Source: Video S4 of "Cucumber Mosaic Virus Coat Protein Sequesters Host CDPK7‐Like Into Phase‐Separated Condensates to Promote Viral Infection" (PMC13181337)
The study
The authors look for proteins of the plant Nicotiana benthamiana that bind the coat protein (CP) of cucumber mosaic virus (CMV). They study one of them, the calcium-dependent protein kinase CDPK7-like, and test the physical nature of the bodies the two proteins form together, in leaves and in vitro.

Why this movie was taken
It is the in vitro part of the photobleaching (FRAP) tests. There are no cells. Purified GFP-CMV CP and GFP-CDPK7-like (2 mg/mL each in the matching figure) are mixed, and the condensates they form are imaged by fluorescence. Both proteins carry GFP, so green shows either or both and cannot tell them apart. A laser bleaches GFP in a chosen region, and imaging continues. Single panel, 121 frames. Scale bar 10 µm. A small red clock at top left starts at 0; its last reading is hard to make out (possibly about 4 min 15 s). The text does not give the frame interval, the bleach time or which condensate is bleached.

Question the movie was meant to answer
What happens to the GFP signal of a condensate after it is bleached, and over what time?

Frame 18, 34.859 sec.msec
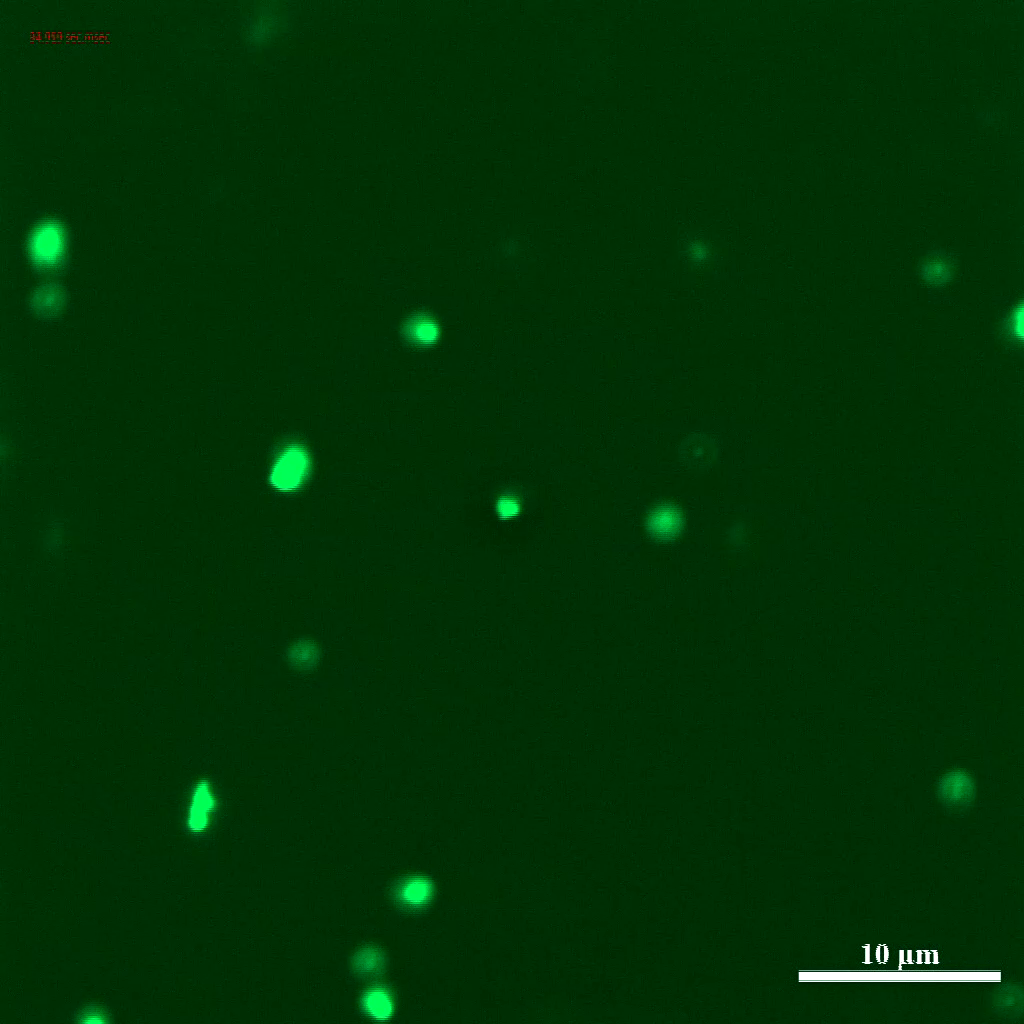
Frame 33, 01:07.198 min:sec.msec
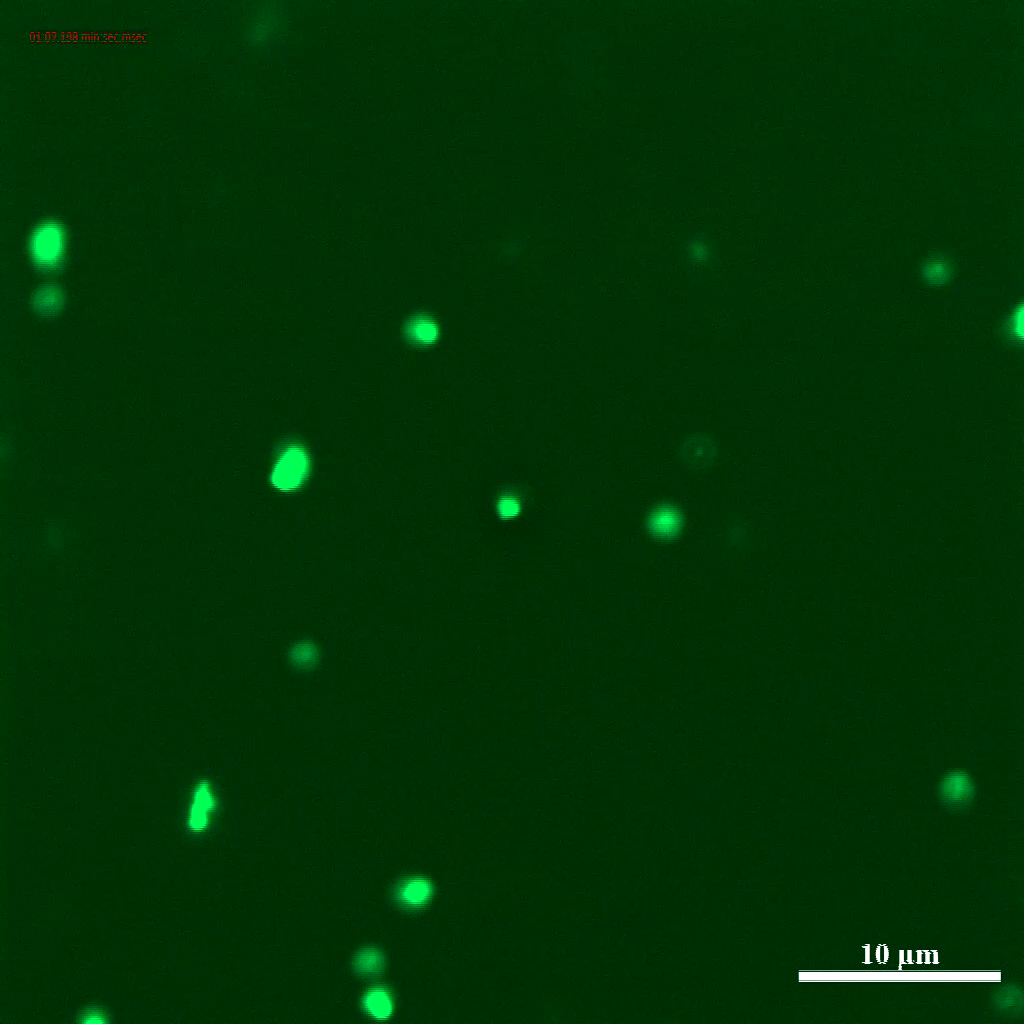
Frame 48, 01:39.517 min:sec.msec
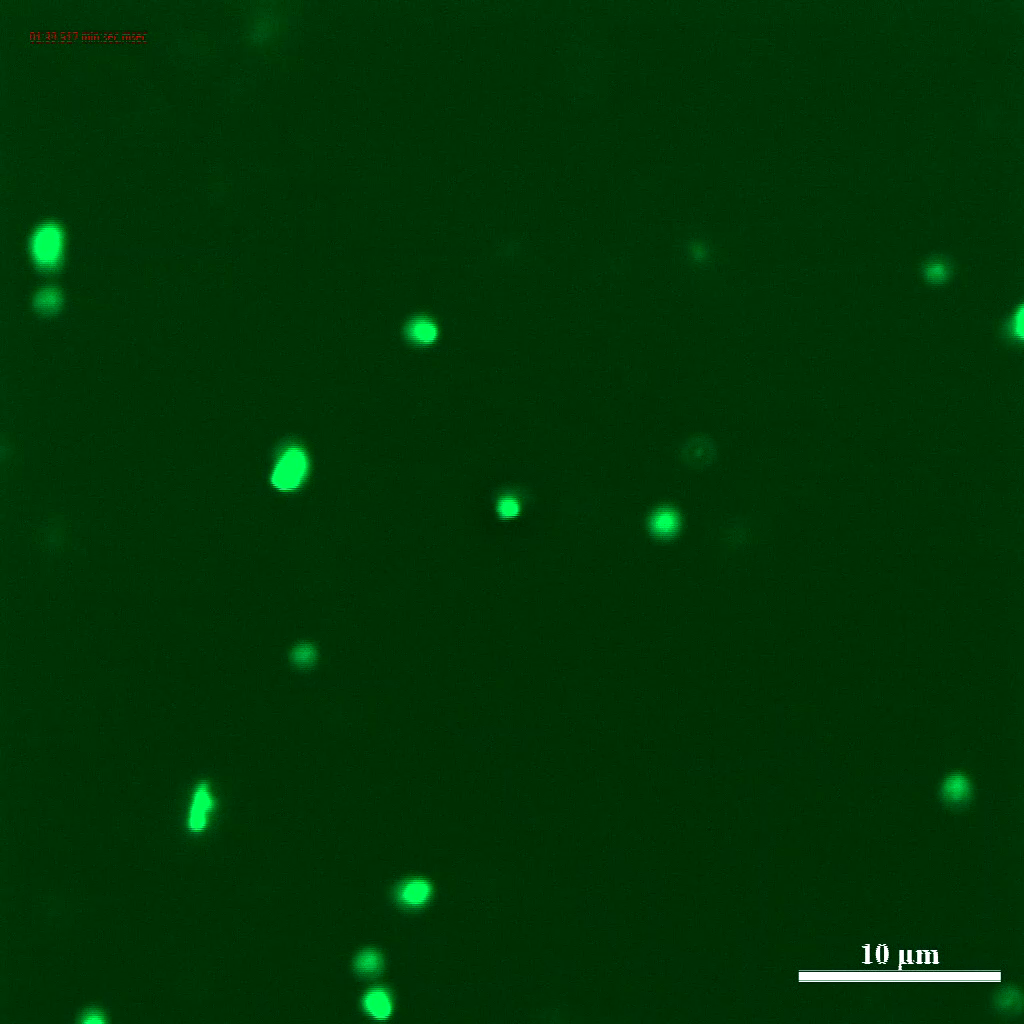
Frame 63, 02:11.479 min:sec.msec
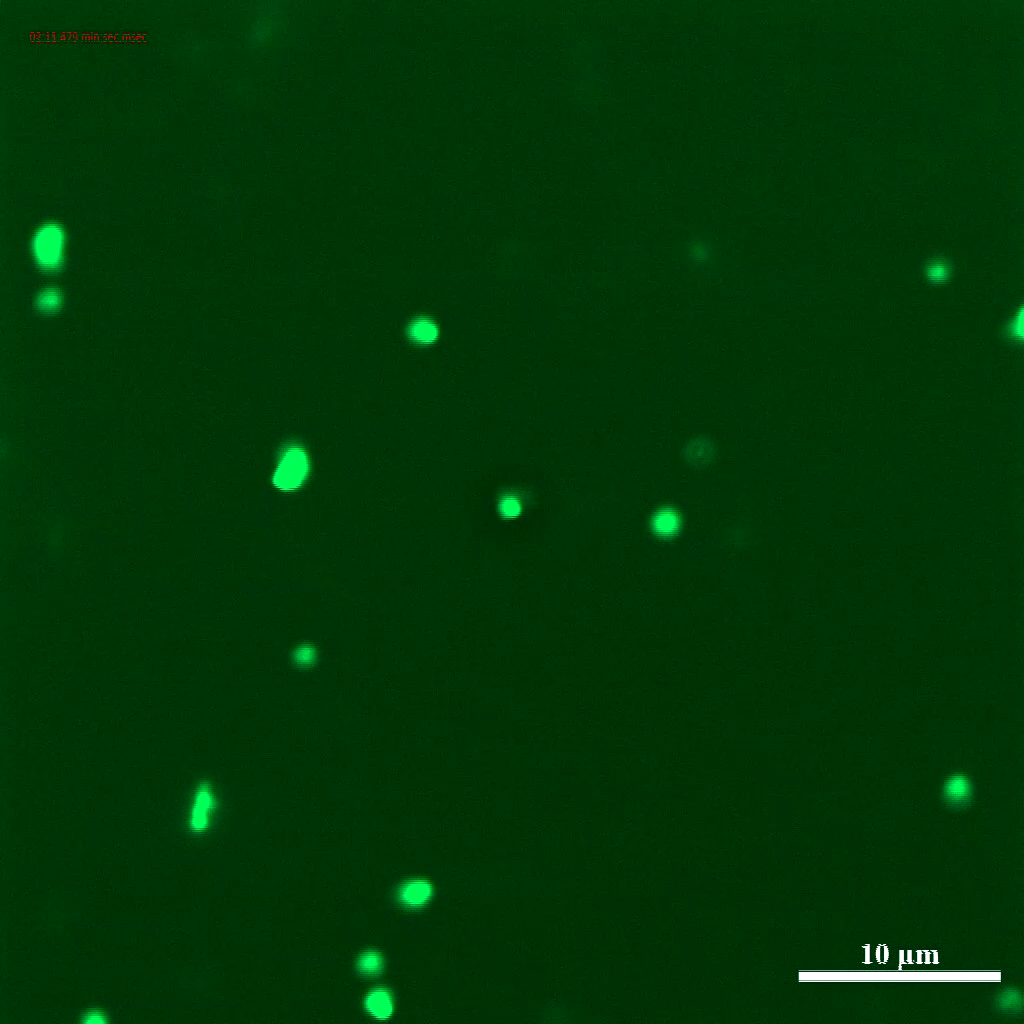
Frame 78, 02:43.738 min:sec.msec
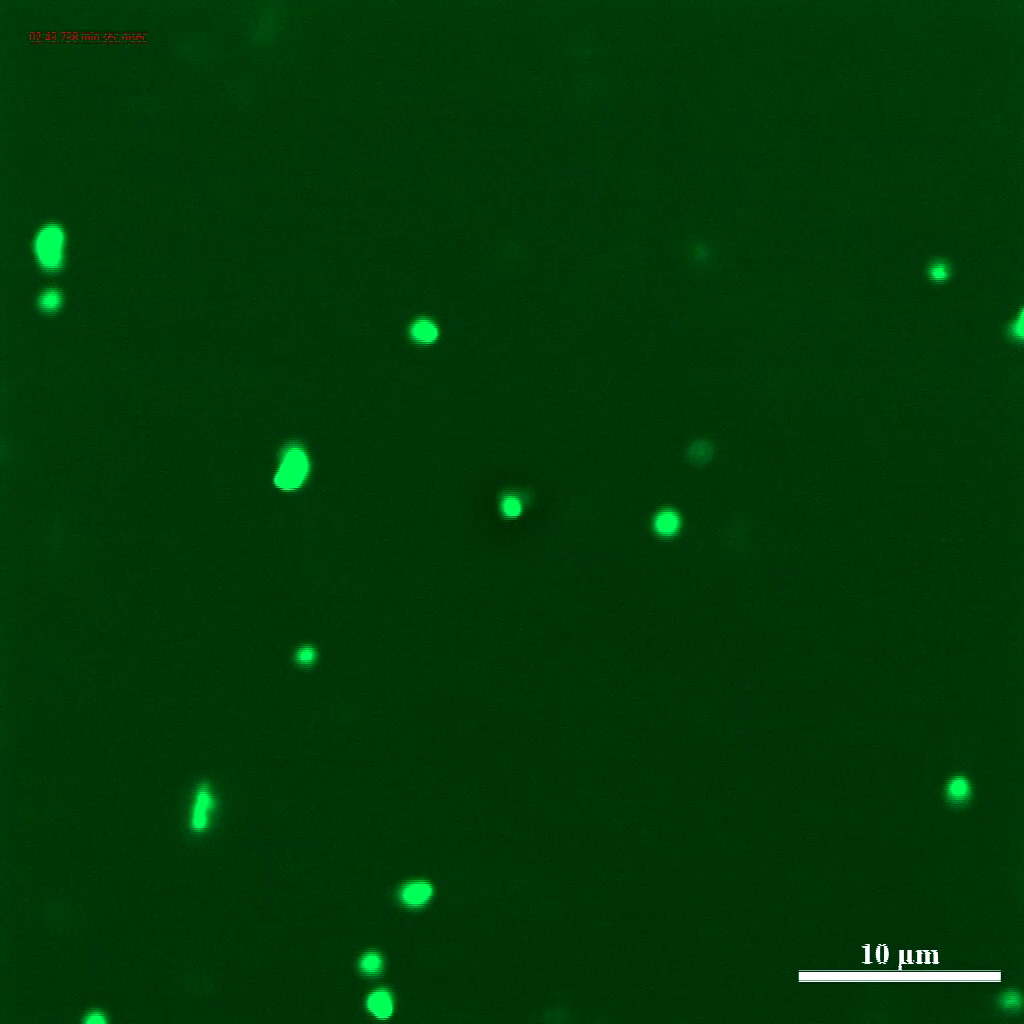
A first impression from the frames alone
A dark bleached footprint outlasts the recording and becomes clearer as the background brightens. Seen: a dark zone a few micrometres across surrounds only the bleached body. It partly fills early, then stands out more clearly with a sharper edge while the whole background brightens. Unbleached bright bodies lack it. Known: freely dissolved protein would erase a patch this small in far less than a second to seconds. Inference: part of the apparent dilute phase is probably an almost immobile protein film on the glass that comes into focus. The reserve of mobile GFP would then be smaller than it looks, so low recovery need not mean a stiff condensate. The film could also be a thin wetting layer of the same proteins. Its own failure to recover is an unplanned FRAP test of that film.

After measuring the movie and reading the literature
Bleached mark on surface film never fully refills
When the laser bleached one protein droplet it also bleached a spot about 3 micrometres wide in the green haze around it, and that spot, although it shrank somewhat, stayed dark for over four minutes, so part of the apparent dissolved protein is probably a stuck layer on a surface.

This rests on one bleached body in one movie, without a z-stack, an empty bleached patch or a glass control. What follows is seen in that body; where the layer lies and what it is made of are untested.

A photobleaching test asks whether molecules in a droplet trade places with fresh ones. Here the laser also bleached the green haze around the droplet, and much of that haze hardly exchanged.

The mark is real. It appears on the first bleached frame around 1 of 1 bleached body, and around 0 of 8 unbleached bodies early, 0 of 9 midway and 0 of 8 late. Empty sites never come close. Its inner part is still dark at 260 s, and as the background rises from 45 to 61 it deepens. Its final edge is sharper than its first in 4 of 4 sectors, which limits lateral spreading to about 4e-4 um2/s. Dissolved protein would refill such a patch in about 0.1 s (established physics).

It is not wholly fixed. In the first minute the summed deficit halved, the rim filled, the radius shrank in 4 of 4 sectors, and midway three of four edges were broad. Either some material is slowly mobile, or the plane was moving through a cone-shaped bleach; the movie cannot separate them.

The later brightening follows focus rather than gain: 6 of 8 dim features lost contrast while 2 gained, and bright streaks sharpened in the background. About 60-75% of the added light is missing near the centre of the footprint. The best reading is a nearly immobile fluorescent layer at a chamber surface coming into focus. Background texture as a whole did not rise, so the streak evidence is local and was chosen by eye.

Two cautions for this recording follow. Background near the surface is not a measure of mobile protein, though by how much cannot be computed. And focus alone changed brightness: from frame 6 to 46 the clipped signal rose 25% in the bleached body, 42-72% in 3 of 7 unbleached bodies, 2-5% in two, and fell 7-12% in two. Part of this body's slower recovery could be focus; its fast first rise is less affected. The averaged curve in Figure 2J is not overturned.

The paper shows this field to 71 s, and I found no mention of a film, footprint or glass treatment. Sticking of condensate proteins to glass is known (PMC11145189), and bleached surface layers have been studied (PMC11648614). This is a further case of a known hazard, not a new phenomenon.

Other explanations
1. Composition variants of the same layer: sedimented sub-resolution precipitate (about 25% within the main reading), or a condensed wetting layer (about 10-15%). Untested; specks fit the first, and the lack of spreading argues against a fluid form of the second.
2. Laser removed or cross-linked the layer rather than only bleaching it (about 10%). For: same mark. Needs a surface layer too. Untested.
3. Slowly mobile crowded or gel-like material in the volume, not on a surface (about 8%). For: the rim filled and summed deficit halved early. Against: later edge sharpening with focus and streaks appearing.
4. Gain or display rise (about 3%). For: with an unknown offset near 41, the linear deficit-background relation alone would fit it. Against: it implies about a fourfold gain, yet 6 of 8 dim features lost contrast.
5. Freely dissolved bleached protein (under 2%): a patch of this size at about 10 um2/s refills in about 0.1 s (established physics).
6. True depletion, optical shadow or detector undershoot (about 3%): absent before the bleach, and in 0 of 8-9 unbleached bodies.
7. New film adsorbing during recording (about 5%): fresh GFP should also land in the footprint and not deepen it, unless the bleach spoiled that spot.
8. Compression memory (about 1%): no repeated blocks.

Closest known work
Nearest: PMC11145189 (opened, passages): dilute-phase molecules stick to slide surfaces and raise background around condensates, and Pluronic F127 reduces this. Same: hidden surface background in condensate imaging. Left as new: only this instance, in CMV CP/CDPK7-like material, revealed by an accidental bleach mark lasting over four minutes.
PMC11648614 (opened, passages): N-WASP layers on lipid bilayers were bleached and did exchange. Differs: bilayer, mobile, deliberate.
PMC8580480 (opened, passages): models FRAP of droplets near a passivated, non-wetting coverslip. Differs: no immobile fluorescent layer in the passages read.
PMC9758202, PMC11424094, PMC13645380: search abstracts only, on limits of condensate FRAP. The search for CMV coat protein condensates returned only the source paper as a direct match.

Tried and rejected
Codec memory. Rings around unbleached bodies: 0 of 8-9. Chance dips at 200 sites. Gain rise: first argued against by the changing deficit/background ratio, but that argument fails if there is a detector offset, so it was dropped and replaced by the dim-feature test. Offset from a noise-variance plot: variance erratic (2.6-3.7), not usable. Texture SD: no rise. A single edge fit with no regard to direction: replaced by four sectors, which showed the mid-movie broadening. Repeat in S3: wrong geometry. Exact condensate recovery: not attempted, about 640-660 pixels saturated before bleaching. How much smaller the mobile reserve is: not computable without the offset.

